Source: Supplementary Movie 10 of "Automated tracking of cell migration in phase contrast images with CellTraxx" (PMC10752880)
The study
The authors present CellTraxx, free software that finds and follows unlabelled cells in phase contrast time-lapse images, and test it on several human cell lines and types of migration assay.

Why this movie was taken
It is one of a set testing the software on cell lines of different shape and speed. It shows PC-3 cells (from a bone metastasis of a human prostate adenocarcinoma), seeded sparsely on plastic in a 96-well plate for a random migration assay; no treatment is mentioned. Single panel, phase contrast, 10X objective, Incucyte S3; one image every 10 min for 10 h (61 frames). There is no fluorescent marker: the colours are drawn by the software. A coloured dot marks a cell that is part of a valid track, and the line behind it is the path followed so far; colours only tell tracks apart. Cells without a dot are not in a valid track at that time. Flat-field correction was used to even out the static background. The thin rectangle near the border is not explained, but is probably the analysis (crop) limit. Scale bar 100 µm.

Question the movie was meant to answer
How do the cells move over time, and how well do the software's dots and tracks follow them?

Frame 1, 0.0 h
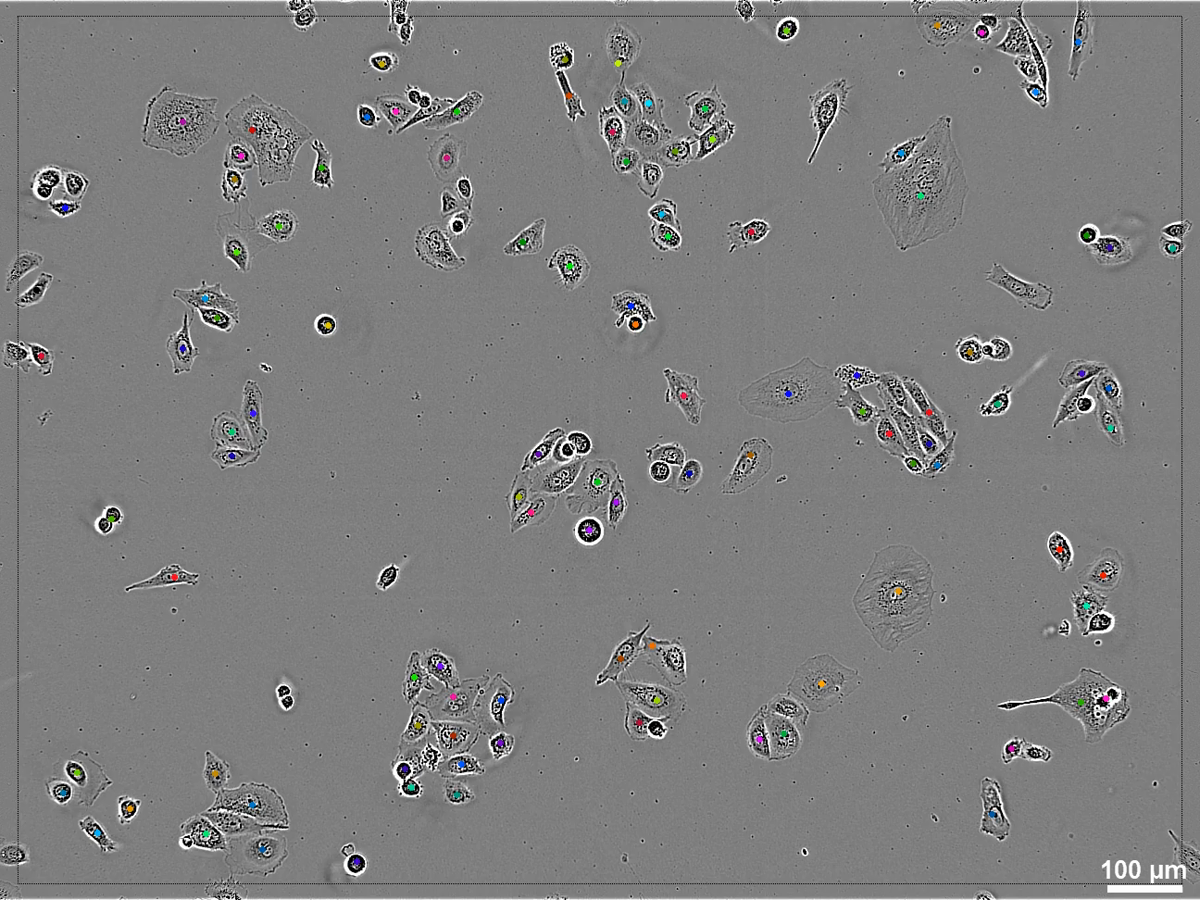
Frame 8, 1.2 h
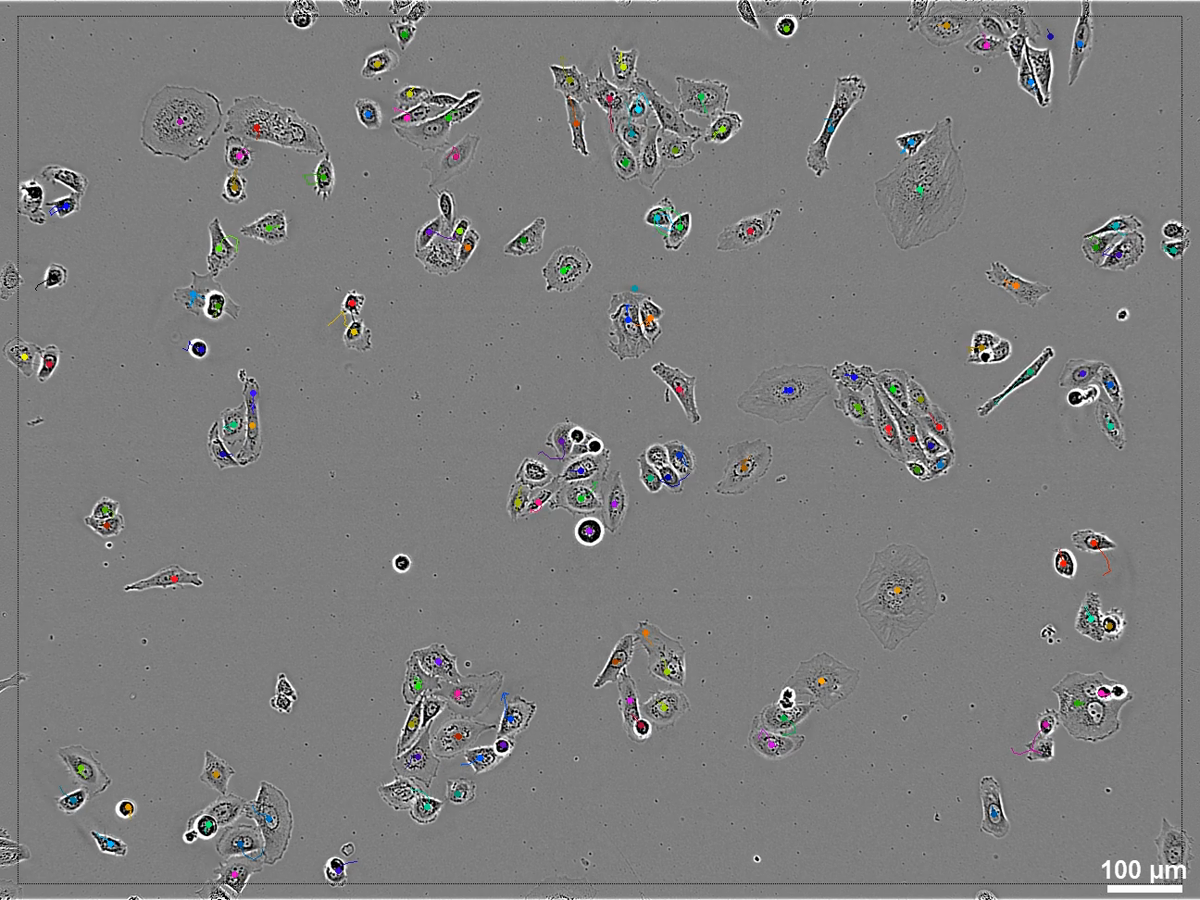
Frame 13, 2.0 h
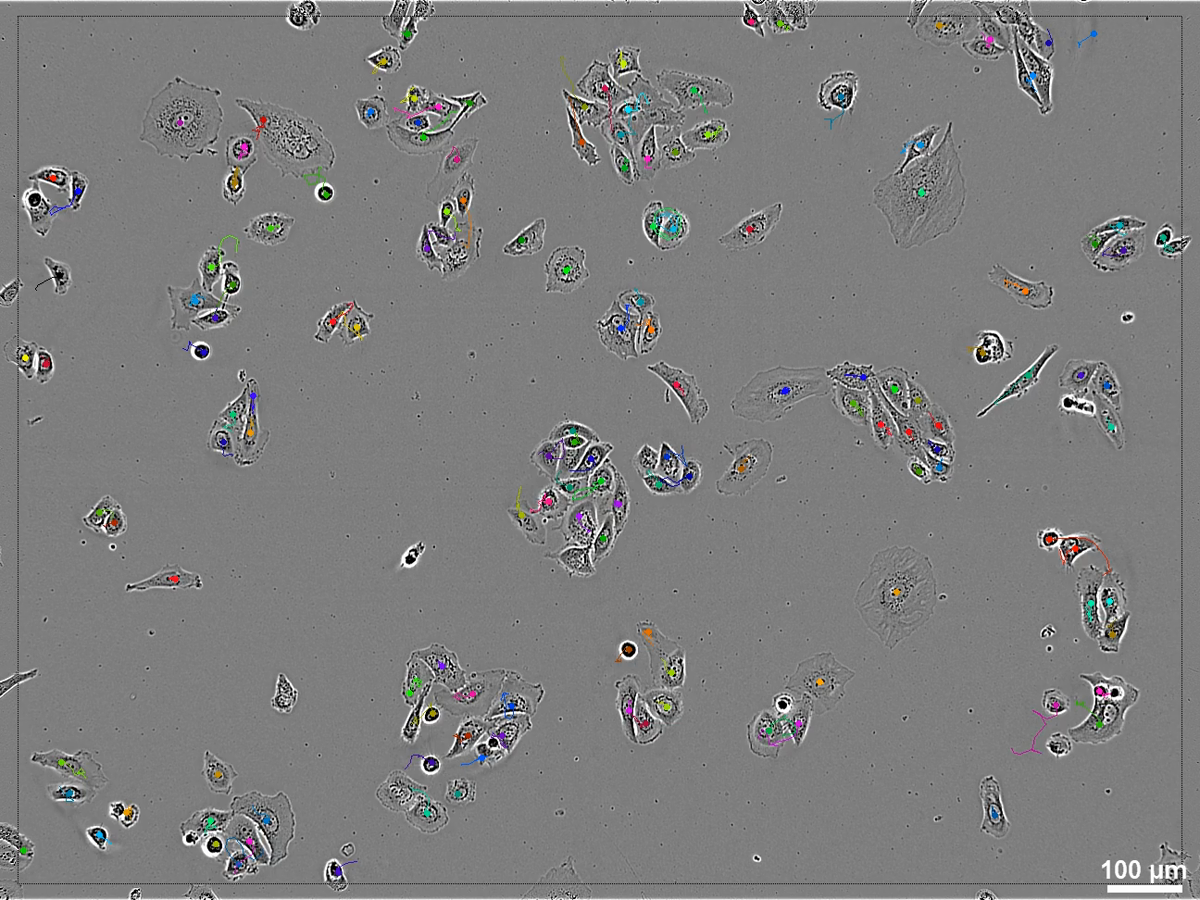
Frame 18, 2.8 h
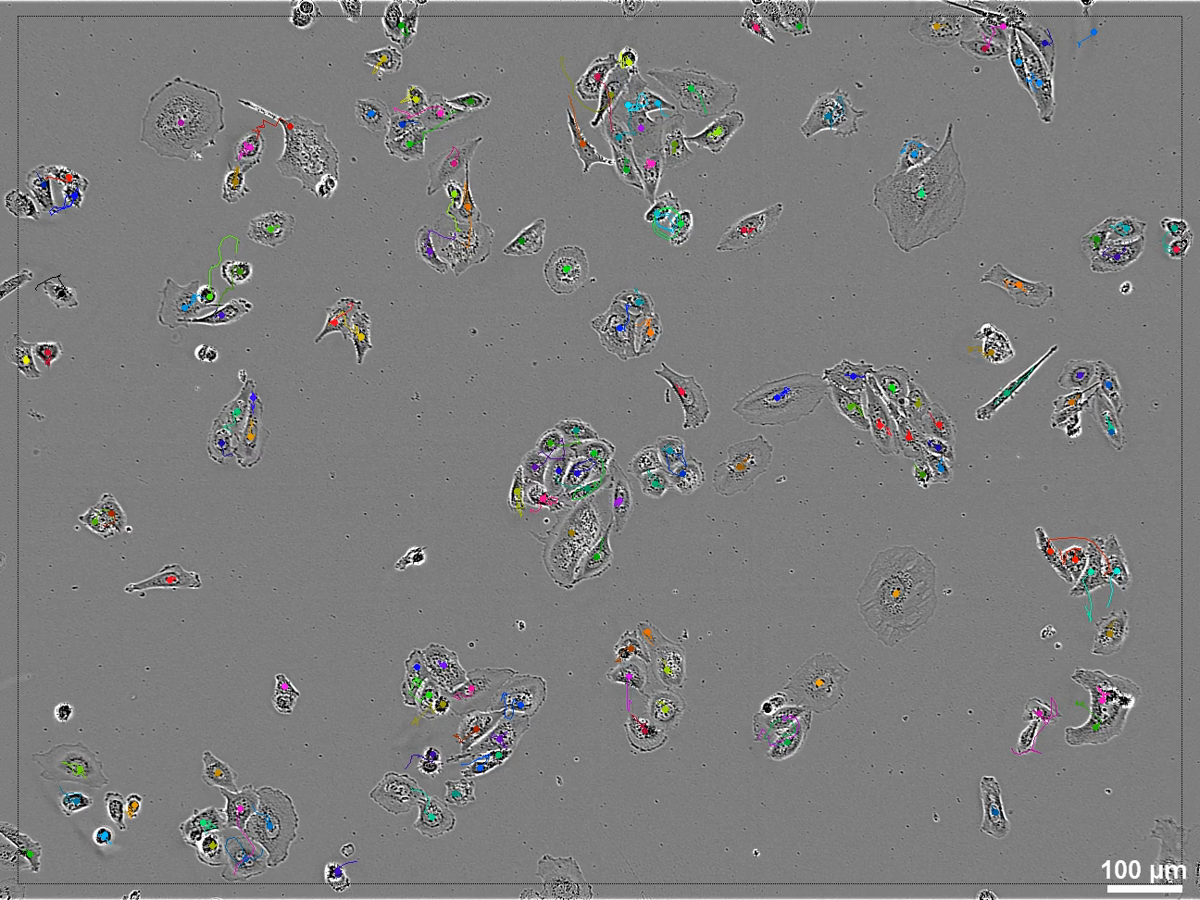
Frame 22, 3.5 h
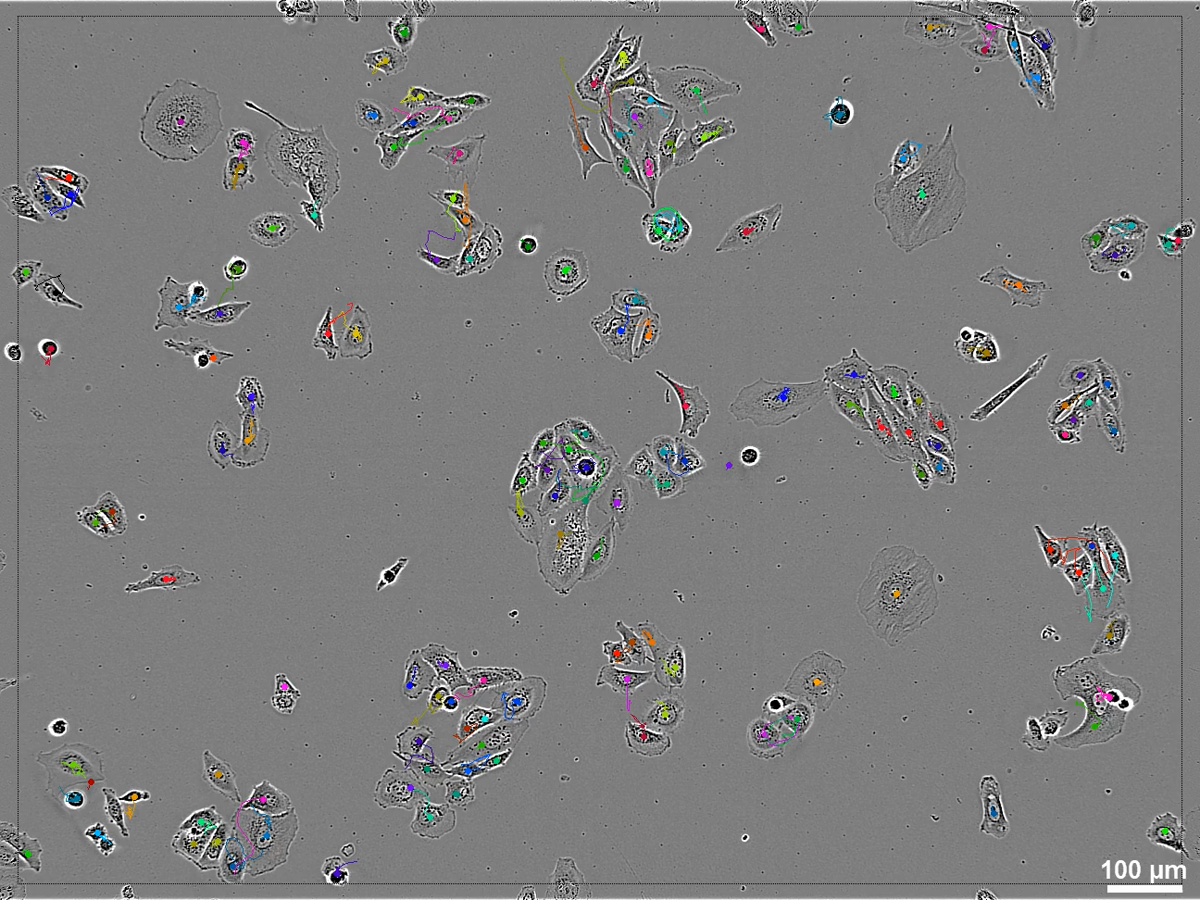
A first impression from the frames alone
Two passengers stay round on a giant for about 8.5 h, then flatten soon after its margin draws in. Seen: two small bright-rimmed cells sit on the giant from the first frame, much longer than an ordinary mitosis here. As the giant's margin withdraws they come to its edge by 8.5 h, and they flatten one after the other on plastic at 8.7 and 8.8 h. They were therefore alive and able to spread. Inference: the giant's dorsal surface probably offers too little ligand or stiffness for adhesion. An alternative is that they were held in a pocket, or partly enclosed, and then released, which would be a reversed cell-in-cell state. Their persistence as a pair also suggests sisters that were never able to respread.

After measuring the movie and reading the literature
Two cells ride a giant, then settle
Two small round cancer cells stayed over one very large spread cell for about eight and a half hours and then flattened one after the other at its edge; why they stayed round was not tested.

What was not tested comes first. No depth imaging exists, so on top cannot be told firmly from partly enclosed; spreading times on cells and on plastic were not compared in matched samples; and nothing measures dorsal ligand or stiffness. The mechanism offered by the first reader is therefore an inference.

The event itself is real. Two small refractile cells lie over a binucleate PC-3 giant from the first frame, pivot about each other at about 18 µm spacing, and stay with it while it spreads severalfold. The edge beside them draws in, and at 8.5 h the outer cell sends a protrusion onto the plastic side. It is flat at 8.7 h and its partner at 8.8 h; both then show nuclei and lamellae. The second rendering, Movie 11, agrees, and drift is negligible. They were alive and competent to spread: 2 of 2.

Counts for a delay imposed by the carrier are small. Three of 3 released cells, at two sites in this movie, flattened at the edge of the cell that carried them; the third is a daughter that sat round over its sister for about four hours. A Movie 15 cell stayed round on a neighbour for about six hours without release. Two of 2 round pairs on bare plastic spread by frames 2-6, with unknown earlier history. The full sequence appeared in 0 of 2 independent movies.

The evidence against is substantial. The outer passenger was at or over the margin in three episodes and flattened only in the last. Under HGF, a cell on bare plastic stayed round about three hours. Other round cells touching or apparently over flat neighbours spread within one to two hours. So edge position is not sufficient, a perch is not required for long rounding, and riding does not always prevent spreading. I put delayed spreading on a cell, relieved by substrate access, at 0.55, and intrinsic delay at 0.3.

Enclosure and release stays possible at about 0.1: live exit from entosis is published, but no vacuole rim or crescent nucleus is visible here.

The source text and Figure 4 do not report the event; the supplementary figures text gave no match, and Figure 8 was not opened. The nearest opened paper shows melanoma cells flattening after reaching substrate through an endothelial opening. What remains new is one PC-3 example with a long ride. Confocal stacks and timed seeding on flat cells and on plastic would decide the cause.

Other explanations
1) Delay intrinsic to the passengers, position incidental, about 0.3. FOR: 2 of 3 edge episodes without flattening; one Movie 16 cell round on bare plastic for about 3 h (HGF-treated well); sisters could be synchronous. AGAINST: both flatten within 10 min of each other at the edge, the outer first.
2) Pocket or cell-in-cell with release, about 0.1. FOR: live exit is published, 4 of 13 inner cells (PMC5624876). AGAINST: no vacuole ring or crescent host nucleus seen, halo like free cells, pair pivots, outer cell overhangs the margin. 10X phase contrast cannot exclude it.
3) Mitotic arrest or budding from the giant, about 0.04 together. AGAINST arrest: two separate cells from frame 1, no further division, each gives one spread cell. Budding before frame 1 cannot be tested.
4) Tracking, focus or splice artefact, below 0.01: both renderings agree, drift negligible.

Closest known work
PMC4266671 (opened) is nearest: melanoma cells probe the top of an endothelial monolayer, contact substrate through an opening, then expand and flatten. Same: flattening follows substrate access. Differs: two cell types, a closed monolayer and active intercalation. 
PMC5624876 (opened): adherent entosis, live exit in 4 of 13; also rounded cells on top of spread cells, and cell-over-cell spreading, under brefeldin A, which speaks against an absolute dorsal block. Differs: other lines, vacuole, drug.
PMC7563411 (opened): review, inner cells may escape alive.
Old work on the upper cell surface as poor support for movement is remembered only; the search did not find it.
Left as new: only this PC-3 example, a pair carried at least 8.5 h and then spreading.

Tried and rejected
A first ring detector found nothing on the pair and a second gave no output; replaced. First pair tracking merged the cells from frame 14, so coverage values in a check after frame 13 are discarded; redone in a check. Before frame 14 coverage round the outer cell was 0.46-1.0, but the halo contaminates it. Halo diameter was too coarse to tell inside from on top. Dwell times were not split by on-cell versus on-plastic, so no such comparison is claimed. A small round body near (990,340) sits beside or on other cells and cannot be followed as one cell through frames 34-40; not counted. A large round cell at (487,191) in Movie 15 stays round from about frame 16 to 61, but its stage and support are unclear; not counted. The earlier statements that riding is a PC-3 habit, and that 2 of 2 other movies repeat it, are withdrawn.

